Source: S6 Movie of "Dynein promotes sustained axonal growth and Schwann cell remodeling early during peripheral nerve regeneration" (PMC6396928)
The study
The authors cut ventral motor nerves with a laser in living zebrafish larvae at 5 days post-fertilization, film the injured axons, and compare motor-protein mutants with wild type siblings.

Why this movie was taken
It belongs to the part that examines the cytoskeleton of motor axons after the cut. The larva is a dync1h1 -/- mutant (dynein heavy chain). Motor neurons carry mnx1:Gal4; UAS:lifeact-GFP-v2a-EB3-RFP, so actin is green (lifeact-GFP) and microtubules are magenta (EB3-RFP). Single panel, maximum intensity projections of image stacks. Magenta arrowheads were added by the authors; in the matching figure they mark microtubules. The printed clock runs from 440 to 875 min; its zero is not stated, probably the time of transection. The interval between images is not stated, and no scale bar is visible in the frames supplied.

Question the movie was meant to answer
How do actin and microtubules behave over time at the tip of a cut motor axon in a dynein mutant?

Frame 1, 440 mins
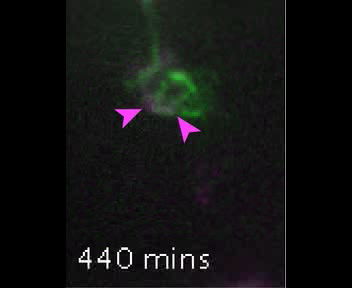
A motor axon that has lost its tip to the laser must rebuild a growth cone, and here the proximal stump of a dynein-mutant axon ends in a swollen, actin-rich bulb. In a working growth cone, actin filaments assemble at the leading edge to push and probe, while microtubules fill the shaft and enter the centre with growing plus ends outward, stabilising the chosen direction and carrying supplies. Dynein walks toward microtubule minus ends, so in axons it hauls cargo back to the cell body; in other neurons, it also helps microtubules resist actin's rearward flow and push into the growth cone. The experiment asks how the two networks behave when the dynein heavy chain is missing.

At 440 min, probably over seven hours after the cut, lifeact marks a thin shaft that opens into the bulb, where F-actin is concentrated in a curved band around a dimmer core, with no clear slender protrusion extending ahead. EB3-RFP, which reports microtubules, is weak and diffuse, lying mostly beside the actin band and reaching the bulb's distal margin at the arrowheads. Microtubules have therefore probably reached the tip, but they do not form a visible straight bundle. Whether the bulb is stalled or preparing to grow cannot be judged from one frame. Faint EB3-RFP spots farther along may be remnants of the severed distal axon.

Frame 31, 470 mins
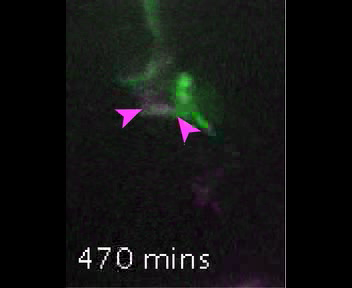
The axon tip is still remodelling its actin, so the stump is not inert. By 455 min the F-actin ring had tightened around its dim core, with lifeact brightest at the proximal end; by 470 min it had become an elongated band that runs into a straight, slender spike pointing obliquely distally, away from the shaft and about as long as the band itself. Such a spike fits a filopodium. New assembly at the membrane, together with breakdown or contraction of the old ring, could produce this within 15-minute steps. A fainter actin arm on the opposite side has also thinned and lengthened slightly.

The microtubules did not follow. EB3-RFP stays between the arrowheads, now more clearly a short band lying across the tip than the diffuse patch I described earlier, and none is resolved in the spike. Actin can therefore probe without dynein heavy chain, while microtubule entry probably lags, though one brief protrusion cannot show that dynein loss is the cause.

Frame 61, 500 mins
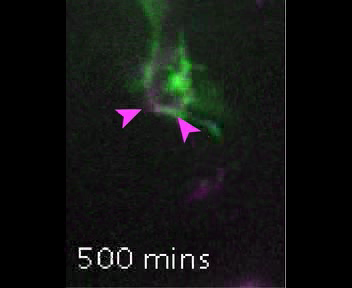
The axon tip keeps building actin protrusions but does not hold a direction. The straight distal spike of 470 min was largely lost by 485 min, while a new thin process grew from the opposite end of the actin mass, back toward the cell body, and lengthened by 500 min. At 500 min a second distal process, thin and curved, also leaves the end of the band across the tip, so the axon is probing forward and backward at once. The opposite side arm shortened as well. Rapid assembly and disassembly at the membrane, probably with myosin pulling filaments inward, would explain this turnover and the irregular actin clump.

EB3-RFP now seems to follow the shaft, turn sharply across the tip, overlapping lifeact there, and start up the far side, so the transverse band is probably the base of a U-shaped continuation of the shaft microtubules. Microtubules that turn aside cannot stabilise a forward protrusion. Actin's rearward flow deflecting them without dynein's opposing force is one possible cause, but this movie alone cannot test it.

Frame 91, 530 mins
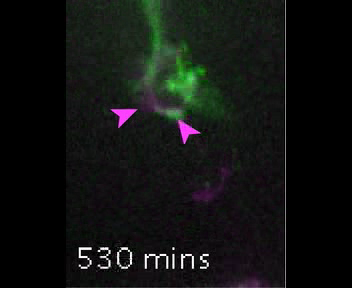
The axon tip spends its actin on large, short-lived protrusions, while its microtubules stay turned at the same place. The distal process of 500 min was gone by 515 min, leaving only a bright spot at the end of the transverse band. By then the proximal spike had become a long, thick, beaded actin column running alongside the shaft toward the cell body, and the bright central spot had dispersed. Some of its actin may have been recycled into the column, though new assembly would look the same. By 530 min the column had collapsed into an irregular clump with short side processes.

EB3-RFP runs down the shaft side, across the tip and, by 530 min, clearly up the far side, so the microtubule turn is now a rounded U rather than a single corner. None is resolved in either process. The distal process had arisen right at this turn, so microtubules were close to a forward route but did not visibly enter it. Lack of microtubule support probably helps explain why these protrusions fail, although filopodia are also naturally brief; a wild-type comparison is needed to implicate dynein.

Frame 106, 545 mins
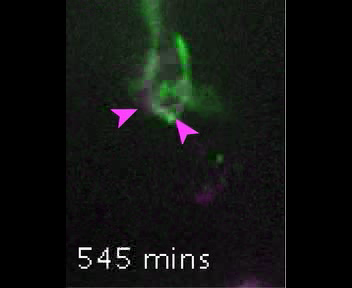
The axon tip rebuilds a protrusion toward the cell body, so its actin machinery is still strong but pointed the wrong way. Within this 15-minute step, the irregular clump and its short side processes gave way to a single smooth, curved lifeact process running back alongside the shaft. It lies close to where the earlier column collapsed, which suggests that this side of the tip repeatedly favours actin assembly, perhaps through persistent local signalling or a surface to follow. Some actin stays behind as a small loop near the tip.

EB3-RFP is strong along the shaft side, rounds the distal margin and climbs the far side as far as the base of the new process, so the microtubules trace a U that opens toward the cell body. They could therefore be steering growth backward, but beyond its base none is resolved in the process. No sustained forward process leaves the turn. A compact, bright lifeact spot now lies ahead, near the distal EB3-RFP remnants, but is not visibly connected to the stump.

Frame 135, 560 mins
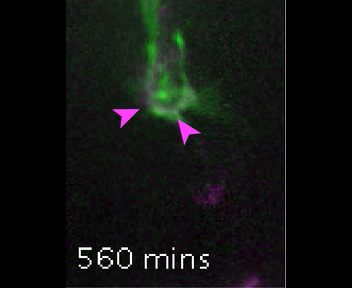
The backward process is now losing actin, while the microtubule turn at the axon tip persists. Between 545 and 560 min, the smooth process running back alongside the shaft thinned to a faint thread, with lifeact left mainly at its far end. That fits filaments disassembling along the process while its end stays anchored or still assembles actin, although part of it may have moved out of the imaged volume. The small loop meanwhile became a bright spot and short streak inside the bend, so actin is again concentrating in the tip.

EB3-RFP keeps its smooth U from the shaft across the tip and up to the base of the backward process, overlapping lifeact there. The microtubules therefore hold their shape while the process they lead to loses its actin, and they are still not resolved within the thread. No sustained forward process has formed. The isolated distal lifeact spot has vanished, so it was not lasting regrowth.

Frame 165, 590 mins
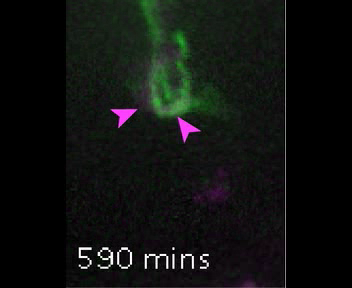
The axon tip refills its backward process with actin, so the loss at 560 min was a temporary dip rather than a collapse. By 575 min lifeact again ran along the whole process as a beaded line, and by 590 min the process had thickened at its far end and curved toward the shaft. This is the longest-lived protrusion so far, present since 545 min, and it still points toward the cell body. Inside the bend, the actin spot has drawn out into a thin streak, while the last stretch of shaft has lost lifeact, probably through local redistribution or a shift out of focus.

EB3-RFP overlaps lifeact around an increasingly rounded U-turn, so the microtubules probably loop at the tip and continue into the base of the backward process. Such support could explain its persistence, although actin might equally be shaping the loop. The distal margin stays smooth, with no clear forward process.

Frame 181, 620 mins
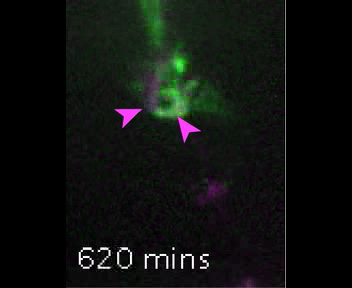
The axon tip is now dismantling its longest-lived backward process and drawing actin into a compact ring. At 605 min lifeact gathered in a thick swelling midway along the process, while the stretch joining it to the tip dimmed; by 620 min the process had shortened to a bright spot, a small actin ring with a dim core had formed at the tip, and a short, blunt process stood out sideways beside it. Disassembly combined with myosin-driven contraction would fit, and the ring resembles the one at 455 min, so the tip seems to cycle between probing and compaction.

EB3-RFP becomes clearer along the outer side of the shaft's last stretch, where lifeact is weak, so microtubules probably bridge that gap before reaching the bend. Their overlap with actin persists across the distal margin. Any microtubules at the process's base did not preserve it, which weakens my earlier explanation for its persistence. Still no forward process leaves the tip.

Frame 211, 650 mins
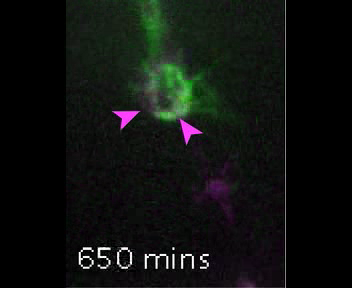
The axon tip goes through another round of probing and compaction. At 635 min it sent out several actin spikes at once: two pointed back toward the cell body on either side of the shaft, and a long one ran sideways from a broad, lifeact-rich base, where the short side process stood at 620 min. By 650 min most had retracted, leaving a faint side spike, and lifeact outlined a larger ring around a dim core. Rapid filament turnover with myosin contraction would again fit. Still no spike leads distally.

EB3-RFP follows the outer side of the ring and overlaps lifeact around its distal margin, with a faint patch near the proximal end. The microtubules therefore probably curl around most of the ring, so actin's outline may partly follow them.

The distal EB3-RFP patch now looks branched and lacks evident lifeact, so it may be a separate cell rather than the axon remnant I suggested.

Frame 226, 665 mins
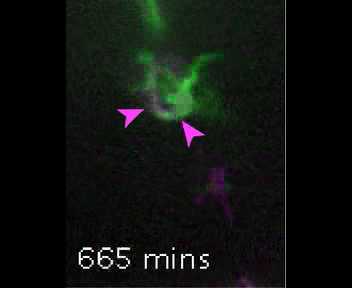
The axon tip breaks its compact ring open and returns to probing, again away from the distal path. In this 15-minute step, lifeact largely leaves the ring's proximal arc, while a thick process extends from its side toward the cell body and then bends sideways. It is longer than the thin side spike at 650 min and arises close by, so it may be that spike elongated and bundled. Filaments from the arc may have been recycled into it, or the arc may have disassembled as new actin formed. Lifeact also fades again from the last stretch of shaft, leaving a small spot beyond the gap.

EB3-RFP still follows the outer side and overlaps lifeact around the distal margin, so the microtubule bend outlasts the actin ring. My suggestion that actin follows the microtubules therefore probably holds only for the distal curve. None is resolved in the new process, and compression blurs its base.

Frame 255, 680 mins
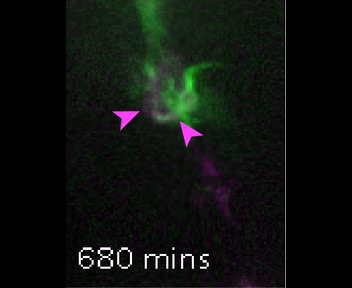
The axon tip keeps its side process for a second time point, but reshapes it rather than lengthening it. Lifeact now marks an upright, brighter base and a sharply hooked, thinner end, so the filaments have probably bundled near the base while the far end swings or is held by its surroundings. Actin also leaves much of the distal margin and gathers inside the bend as a short finger and a small loop at the process's base. A stubby lifeact extension now projects past the end of the transverse band, roughly distally. It is the first hint of forward probing in a long time, but too short and blurred to call regrowth. Lifeact also partly refills the shaft gap, so that loss was temporary.

EB3-RFP still turns the corner and stands out more along the distal margin as actin thins there, so the microtubule bend does not depend on dense local actin. Its overlap with the small loop suggests that microtubules may curl there too, but none is resolved in either process. The distal EB3-RFP patch has changed from branched to elongated, which favours a separate, shape-changing cell over a static remnant.

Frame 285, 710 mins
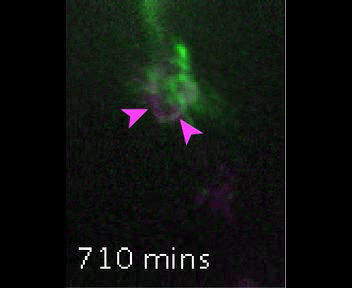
The axon tip swings its probing back toward the cell body, and its brief forward attempt fails. By 695 min the hooked end of the side process was gone, leaving a straight, tapered lifeact spike beside the shaft, while the short finger inside the bend had become a thick J of actin joined to the small loop. By 710 min the J had dispersed and the spike was thicker, beaded and brightest at its far end. Filaments may have been redistributed into it, but new assembly there would look the same. The stubby distal extension persisted at 695 min without clearly lengthening, then faded, so it was not regrowth.

EB3-RFP still turns the corner and crosses the distal margin, even as lifeact there falls further, which again suggests that the bend does not need dense actin. Both markers overlap in the now larger, rounded loop, so microtubules may curl inside it, but none is resolved in the spike. The distal EB3-RFP patch changed shape again and dimmed, though a focus shift could contribute.

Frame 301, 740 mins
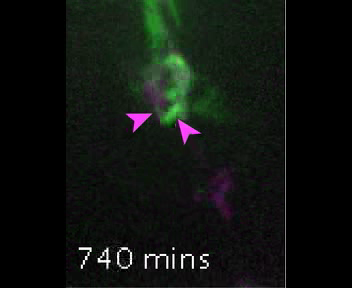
The axon tip goes through another compaction and then shifts its actin toward the distal margin. By 725 min the backward spike had retracted, and lifeact formed a ring around a dim core, brightest on the side facing the cell body, with a separate spot at the distal end. By 740 min the arc on the shaft side had faded, the ring had narrowed, and the distal spot had become a short, bright oblique band. Local assembly at the distal margin would fit, as would contraction drawing filaments there, and it does not clearly project forward. An isolated lifeact spot ahead of the tip at 725 min is gone by 740 min, so it was not lasting regrowth.

The microtubules curl further in the same step. EB3-RFP remains at the outer side of the bend but now also climbs the far side to the loop's proximal corner, where it was weak before and roughly doubles between 710 and 740 min, while the loop narrows by about a quarter. The U has therefore probably become a nearly closed loop, with none extending forward. The distal EB3-RFP patch has brightened again along with the shaft's lifeact, so its earlier dimming was probably focus. A thin lifeact line beside the shaft could be a neighbouring axon.

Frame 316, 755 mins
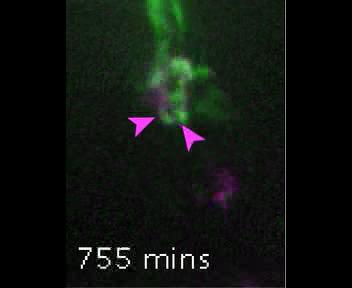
The axon tip loses its distal actin build-up and sends a new probe out sideways, so the shift toward the distal margin at 740 min did not lead to forward growth. The bright oblique band has given way to a thin lifeact curve around the margin and a beaded streak along the loop's long axis. Meanwhile, a short, thick process projects sideways from the loop's proximal end. A faint spike was already present near there at 740 min, so existing filaments may have been bundled and reinforced, although the compressed image blurs the process's edges. Lifeact also refills the last stretch of shaft, again showing that its loss there is reversible.

EB3-RFP persists at the outer side of the bend, and the two markers overlap at the shaft's corner, the proximal arc and the distal curve. Microtubules therefore probably still follow the hairpin, with none resolved in the side process or ahead of the tip. The distal EB3-RFP patch has rounded up around a brighter spot, which again favours a separate, shape-changing cell.

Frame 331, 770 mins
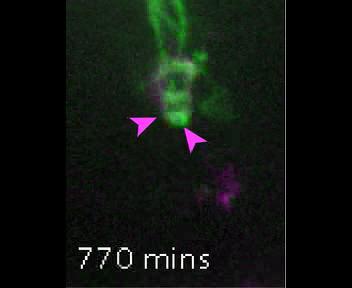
The axon tip gathers actin at its distal margin again, still without sending a process forward. By 770 min the thin lifeact curve there had become a bright, rounded cap, with a second actin patch across the middle of the loop, where the streak had been. Local assembly or contraction could produce this, as at 740 min, and the smooth edge looks more like compaction than probing. At the proximal end, actin now forms a bar that closes the ring on the shaft side, while the side process has bent toward the cell body and ends in a small clump.

EB3-RFP dims at the outer bend but still overlaps lifeact along the proximal bar and the loop's sides, so the microtubules probably remain curled, with none visible ahead of the cap. The thin lifeact line beside the shaft now reaches almost to the loop, so it could belong to this axon rather than the neighbour I suggested, although a focus shift could also reveal it.

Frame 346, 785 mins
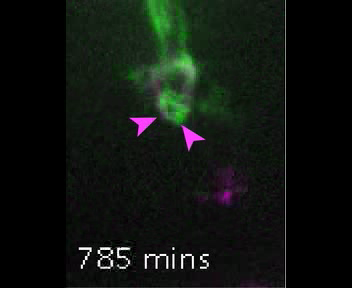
The axon tip switches its probing to the other flank and breaks up its distal cap, so it still has no stable front. Over this step, the side process and its end clump disappear while lifeact brightens at the nearby proximal corner of the loop, as expected if the process retracted and left its actin there. A faint, short process now projects sideways from the outer side of the bend. The rounded cap and the patch across the loop give way to a small actin ring at the distal end, probably by filament turnover with contraction, and the tip has not advanced.

EB3-RFP overlaps lifeact along the proximal arc and down the loop's sides, and now shows at the distal margin where the cap has thinned. The curled microtubules therefore outlast another actin rearrangement, with none visible ahead. The thin lifeact line beside the shaft now appears to meet the bright corner, which favours a connection to this axon, though overlap in projection would look the same.

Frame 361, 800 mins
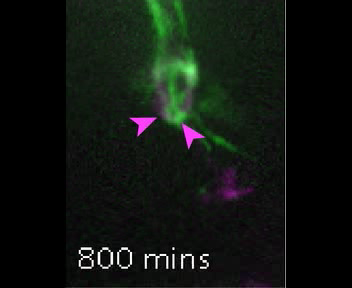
The axon tip sends actin out on its distal side, its clearest forward probe since 500 min, but its microtubules remain curled behind. Within this 15-minute step, a long, thin lifeact process appears obliquely ahead of the distal margin, with a shorter prong beside it. Such straight, slender processes fit filopodia built from bundled actin. Lifeact is faint at the base, so the link to the tip is probable rather than certain, and a neighbouring cell's process could look similar. The probe from the outer bend has meanwhile retracted. The small distal ring of 785 min has given way to a streak along the loop's axis and a compact distal cap.

EB3-RFP now stands out along both sides of the loop, flanking the actin streak, and joins around the distal cap, which strengthens the hairpin interpretation. None is resolved in the new process, so it lacks visible microtubule support and may be as brief as its predecessors.

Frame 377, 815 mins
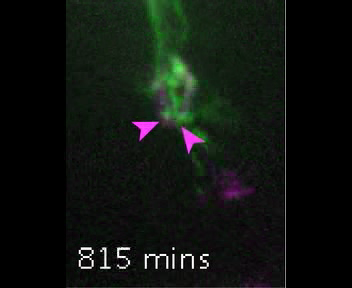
The axon tip pulls back most of its long oblique process while a second one lengthens, so forward actin changes route rather than disappearing. By 815 min the oblique process has lost its far part and survives as a short, bright stub just off the distal margin, as expected for a filopodium whose actin bundle disassembles or retracts. A thin lifeact process now runs more directly ahead, where the shorter prong was, toward the small spot beside the distal EB3-RFP patch. It is probably that prong lengthened, but its base is dim and a neighbouring cell could contribute.

Lifeact also leaves the loop's bright proximal corner and gathers in a peak pointing toward the cell body, while the cap flattens to a thin distal band. The axial streak persists. EB3-RFP still flanks it and shows faintly just outside the distal band, so the microtubules probably remain looped around the margin. None is resolved in the forward processes, so these too lack visible microtubule support.

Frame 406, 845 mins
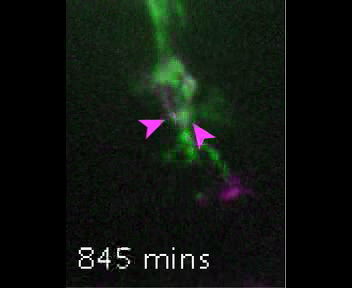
The axon tip now keeps actin on the distal side and builds it into a branched array, its most sustained forward probing so far. By 830 min two lifeact branches lay ahead, one ending in a bright clump beside the distal EB3-RFP patch. By 845 min the clump had spread into a beaded line reaching that patch's edge, while a dense cluster with short side branches filled the gap next to the tip. Filopodia reinforced by new assembly from their base would fit, and they now have a clearer connection to the stump.

EB3-RFP still outlines the loop, showing at its distal margin at 830 min as actin thinned there. At 845 min it is strong at the margin and pale overlap reaches the neck of the new array, but bright lifeact spills enough into the other channel to prevent calling it microtubule entry. The distal patch, rich in RFP but poor in GFP, could be a phagocyte holding axon debris, since RFP survives acidic lysosomes better.

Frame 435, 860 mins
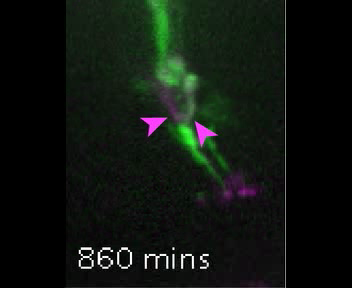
The axon tip concentrates its forward actin into one thick process, while its microtubules still turn back at the base. Between 845 and 860 min, the forked cluster lost its side branches and became a thick, bright lifeact process that tapers to the edge of the distal EB3-RFP patch, with the thinner branch running parallel beside it. Pruning of side filopodia, with bundling and new assembly in the surviving stalk, would fit. Forward actin has now lasted several time points, so distal probing does not require dynein heavy chain in this axon.

EB3-RFP runs down the outer side of the loop, rounds a narrow turn between the arrowheads and continues up the other side, overlapping lifeact there. This is one of the clearest views of the hairpin, and it ends just where the bright actin begins. The pale overlap at the neck at 845 min therefore probably was not lasting microtubule entry. The distal patch has split into two bright spots within a dimmer body, consistent with a shape-changing cell that the processes may be contacting.

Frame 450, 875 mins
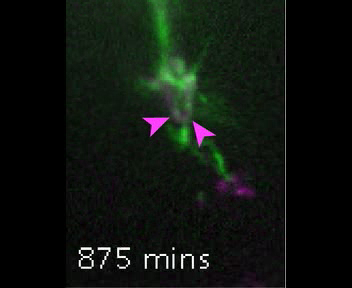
The axon tip dismantles most of its thick forward process, so even its strongest forward probe does not last. Within 15 minutes lifeact in that process shrinks to a stubby clump just ahead of the hairpin, with only a faint trail beyond, as expected if the filament bundle disassembled or was pulled back; forward actin as a whole falls by about two fifths. The parallel branch instead brightens and thickens in its distal part, still reaching the RFP-rich patch, so some forward actin remains. Its base is too faint to confirm its link to the tip. Meanwhile actin builds up across the loop's proximal end, with a side process beyond the shaft and a thin spike toward the cell body, so probing is scattered again.

EB3-RFP still turns back between the arrowheads, with none resolved in either forward process. The loop is now at its narrowest, little more than half as wide as at 500 min. Across the movie, this mutant axon keeps actin highly dynamic while its microtubules stay looped and the tip barely advances. That fits failed microtubule entry without dynein, but only comparison with siblings can show the cause.

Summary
A cut axon regrows when actin probes ahead and microtubules enter and stabilise a chosen probe. In other neurons, dynein carries cargo toward the cell body and counters the pull of actin and myosin (PMC4491617). In this dynein-mutant axon, the two networks stayed mismatched from 440 to 875 min. Actin was vigorous: lifeact shifted between compact rings or clumps (455, 620, 650, 725 min) and protrusions, usually remodelled within one or two 15-minute steps. Many pointed toward the cell body or sideways, including a backward process lasting from 545 to about 605 min. Brief distal probes appeared at 470 and 500 min, and forward actin was sustained from 800 min, though its route kept changing. The thickest process, at 860 min, had largely disassembled by 875 min, while a parallel branch brightened. EB3-RFP instead stayed turned at the tip: diffuse at 440 min, a U up the far side from about 500 to 545 min, and a nearly closed loop from about 740 min that narrowed to little more than half its width at 500 min. The tip barely advanced, so actin assembly stayed active without productive regrowth.

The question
Actin at the cut tip remains dynamic and repeatedly changes direction, whereas microtubules probably turn back at the distal margin and do not visibly follow the probes. The movie answers the descriptive question well at the level of bundles. The U is clear at 545 and 680 min and the hairpin at 800 and 860 min; at 875 min EB3-RFP still turns back behind the forward actin. Individual microtubules, their polarity and EB3 comets are unresolved, and spill-over from bright lifeact could hide faint entry. The study's wild-type movie looks different: actin branches lead, and EB3-RFP extends down the trunk and into the branches by 635 to 665 min. Another dynein-mutant movie shows EB3-RFP advancing with a process until about 604 min, then falling back, so looping is not the only mutant outcome. One axon of each kind cannot show that dynein loss causes the loop; degeneration of the tip or a local obstacle could contribute.

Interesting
1. The microtubule turn outlasts nearby actin, remaining at 680 and 710 min as distal lifeact thins. It may be a stabilised loop, like the looped microtubules of growth cones paused by Wnt3a (PMC4529215). Moderate confidence: EB3-RFP may coat the lattice, and weak lifeact does not exclude actin. Photoconvert tubulin to measure turnover, and briefly inhibit myosin II or actin assembly to see whether the loop opens.

2. Actin repeatedly compacts into rings, then probes again. Myosin contraction or actin curling around the loop could explain this. The recurrence is fairly certain, the mechanism is not. Image myosin and membrane faster in mutants and siblings, then inhibit myosin.

3. Late forward processes reach a shape-changing, RFP-rich patch (845 to 875 min). It may be a phagocyte holding axon debris that guides or contacts the axon. Low confidence: projection could mimic contact, and axon remnants or autofluorescence remain possible. Label macrophages and Schwann cells, check depth in the stacks, and ablate each cell type.

